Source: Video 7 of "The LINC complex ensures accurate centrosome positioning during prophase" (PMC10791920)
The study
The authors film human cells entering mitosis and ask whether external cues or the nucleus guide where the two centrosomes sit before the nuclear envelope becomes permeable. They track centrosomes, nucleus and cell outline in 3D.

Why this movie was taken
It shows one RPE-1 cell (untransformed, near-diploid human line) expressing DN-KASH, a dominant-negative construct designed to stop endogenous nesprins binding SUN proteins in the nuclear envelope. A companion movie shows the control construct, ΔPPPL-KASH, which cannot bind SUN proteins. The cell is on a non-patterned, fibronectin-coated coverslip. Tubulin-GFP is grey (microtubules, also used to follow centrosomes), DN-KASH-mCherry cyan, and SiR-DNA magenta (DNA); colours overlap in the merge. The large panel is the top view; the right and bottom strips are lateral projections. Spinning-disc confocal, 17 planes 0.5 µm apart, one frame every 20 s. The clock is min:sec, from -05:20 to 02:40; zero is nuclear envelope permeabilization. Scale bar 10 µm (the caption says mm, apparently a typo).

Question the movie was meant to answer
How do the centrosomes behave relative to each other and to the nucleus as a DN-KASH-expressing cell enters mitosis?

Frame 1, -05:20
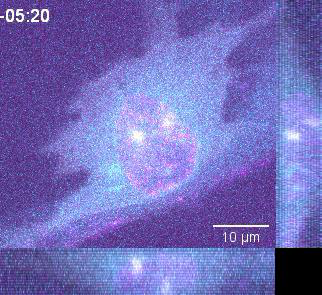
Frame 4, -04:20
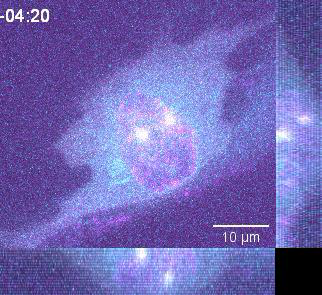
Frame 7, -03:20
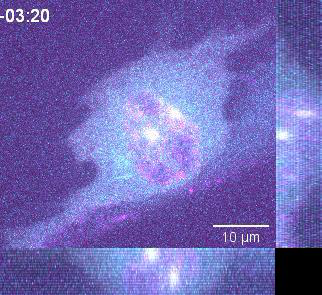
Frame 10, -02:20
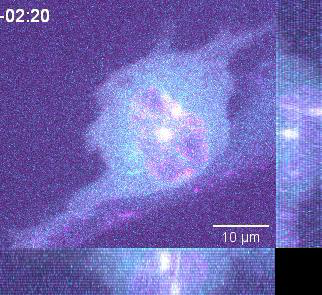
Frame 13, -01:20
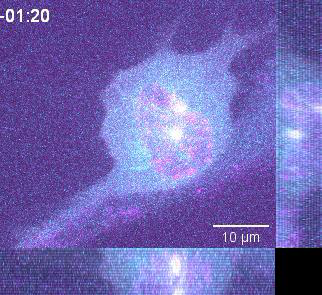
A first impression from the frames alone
The coverslip-side centrosome moves away from a neighbouring chromatin landmark, so it probably slides over the nucleus. A small SiR-DNA focus lies roughly 2 µm from the coverslip-side centrosome and can be followed, with noise, from -05:00 to -02:40. The gap is steady until about -04:20, then widens to a little over 3 µm, while the focus advances about as far as the nucleus. The notes left sliding and out-of-plane nuclear rolling unresolved. If the focus lies on the coverslip-facing side, rolling would carry it along with the centrosome, so the widening gap favours sliding along the envelope. Motors on the envelope that do not need nesprins, such as pore-bound dynein, could drive this (inference). The depth of the focus cannot be read from the top view; if it lies on the opposite face, the same shift could come from rolling.

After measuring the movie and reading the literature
Centrosome shifts across the chromatin in DN-KASH cell
In the one filmed human cell expressing a construct meant to cut nesprin links to the nuclear envelope, the centrosome beneath the nucleus moves about 2 µm relative to the chromatin in 140 seconds before the envelope opens, much as centrosomes do, and further, in an unmanipulated cell.

What could not be tested comes first. The reader's decisive check, the depth of the DNA focus, fails: it is too faint in the side strips, and control columns give similar answers. There is no envelope marker, raw stack or motor perturbation, and the matched control V6 was not measurable. So "slides on the envelope" and any motor remain inference.

The observation itself is real, in one cell and one of its two centrosomes. The focus is 7-11 standard errors above background in frames 2-9, and its gap to the coverslip-side centrosome grows from 2.0 to 3.4 µm, starting between frames 3 and 4.

The nucleus also rotates about 8° in the image plane, which the notes missed. In a nuclear frame built from chromatin and rim patches, the coverslip-side centrosome still moves 1.9-2.1 µm in 140 s and the other 0.1-0.5 µm. The result holds with two tracking methods, with two patches I had first left out, and without the focus. The frame is not perfectly rigid: most patches fit within 5 px, but one weak central patch misses by 8.4 px, against 12 px for the centrosome.

Roll out of the plane can be tested with a brighter southeast chromatin spot. A sufficient roll is 25-44° and should raise that spot 21-35 px relative to the lower centrosome and 16-28 px relative to the upper one. The observed changes are -1.5 and -5.5 px. These differences are immune to focus drift, so roll is not the main cause. A crude estimate of the focus falling in depth pointed the other way, but is unreliable. Local deformation is not excluded: the centrosome lies in a groove, and DN-KASH nuclei can be grooved.

The behaviour is not special to DN-KASH. In the unmanipulated cell both centrosomes move 1.45-5.3 µm against chromatin in equal windows, and in the shSUN1 cell one moves about 1 µm while the other moves 0.05-0.4 µm.

The source paper says centrosomes move along the envelope, that pore pathways work in parallel with LINC, and that DN-KASH compromises positioning. Fig 5E shows this cell, and Fig S4E appears to, with DN-KASH at its rim. Earlier work describes movement beneath the nucleus and mild effects of nesprin displacement. What is left as new is a chromatin-frame measurement in one cell.

Conclusion: sound observation, motion against chromatin shown, sliding likely but unproven, mechanism untested, behaviour ordinary.

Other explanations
1. Local nuclear deformation, about 22%: the lower centrosome drags or reshapes a groove, so it shifts against distant chromatin without sliding on its own envelope patch. FOR: grooves in Video 7 and in DN-KASH lamin B1 (Fig S4G); patch residuals of 4-8 px; x-z narrowing; the authors discuss deformation and invagination. AGAINST: an affine fit removes almost none of the residual, but cannot model a groove. Not excluded.
2. Rigid out-of-plane roll as main cause, about 4%. FOR: the crude falling depth of the focus. AGAINST: the drift-free southeast-spot test has near-zero or opposite sign where +16 to +35 px is needed. A small roll may contribute.
3. Movement of the focus during condensation, under 3%: it follows the other patches to 1.7 px, and dropping it leaves the residual at 2.15 µm.
4. Drift, refocus or tracking artefact, under 2%: same-frame comparison, two tracking methods agree; the z jump between frames 1 and 2 is outside the window. Chroma is coarse, but the focus is also in luminance.
5. In-plane rotation: real, about 8°, but corrected for.

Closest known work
Nearest: PMC10791920 (source; opened by passages): same cell and perturbation, and states that centrosomes move along the envelope. Left as new: only the chromatin-frame measurement in this single cell.
PMC7262599 (opened by passages; Cell Rep 2020): in U2OS, centrosomes congress toward the nuclear centroid underneath the nucleus, with NE dynein, microtubules, actin and LINC involved; notes that dominant-negative KASH in Booth et al. did not appear to affect separation. Same kind of motion; differs in cell line and in no chromatin landmark seen.
PMC2850381 (opened by passages; PLoS Biol 2010): RanBP2-BICD2-dynein tethers centrosomes; nesprin displacement much milder than dynein depletion (unpublished data). Makes nesprin-independent motors plausible; no landmark measurement seen.
PMC10140047 (not opened): BICD2 phosphorylation and centrosome separation. Nunes et al. 2020 known only through citations; not returned by search.

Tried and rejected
Nuclear outline by chroma threshold leaked into background. Focus depth from the strips gave z 8-32 px with control columns alike. x-z patch flow was edge-dominated. The first control fits in V4, V5 and V6 had few or contaminated patches and were replaced by grids that exclude centrosomes. KASH rim signal was not separable in the merge; Fig S4E used instead.

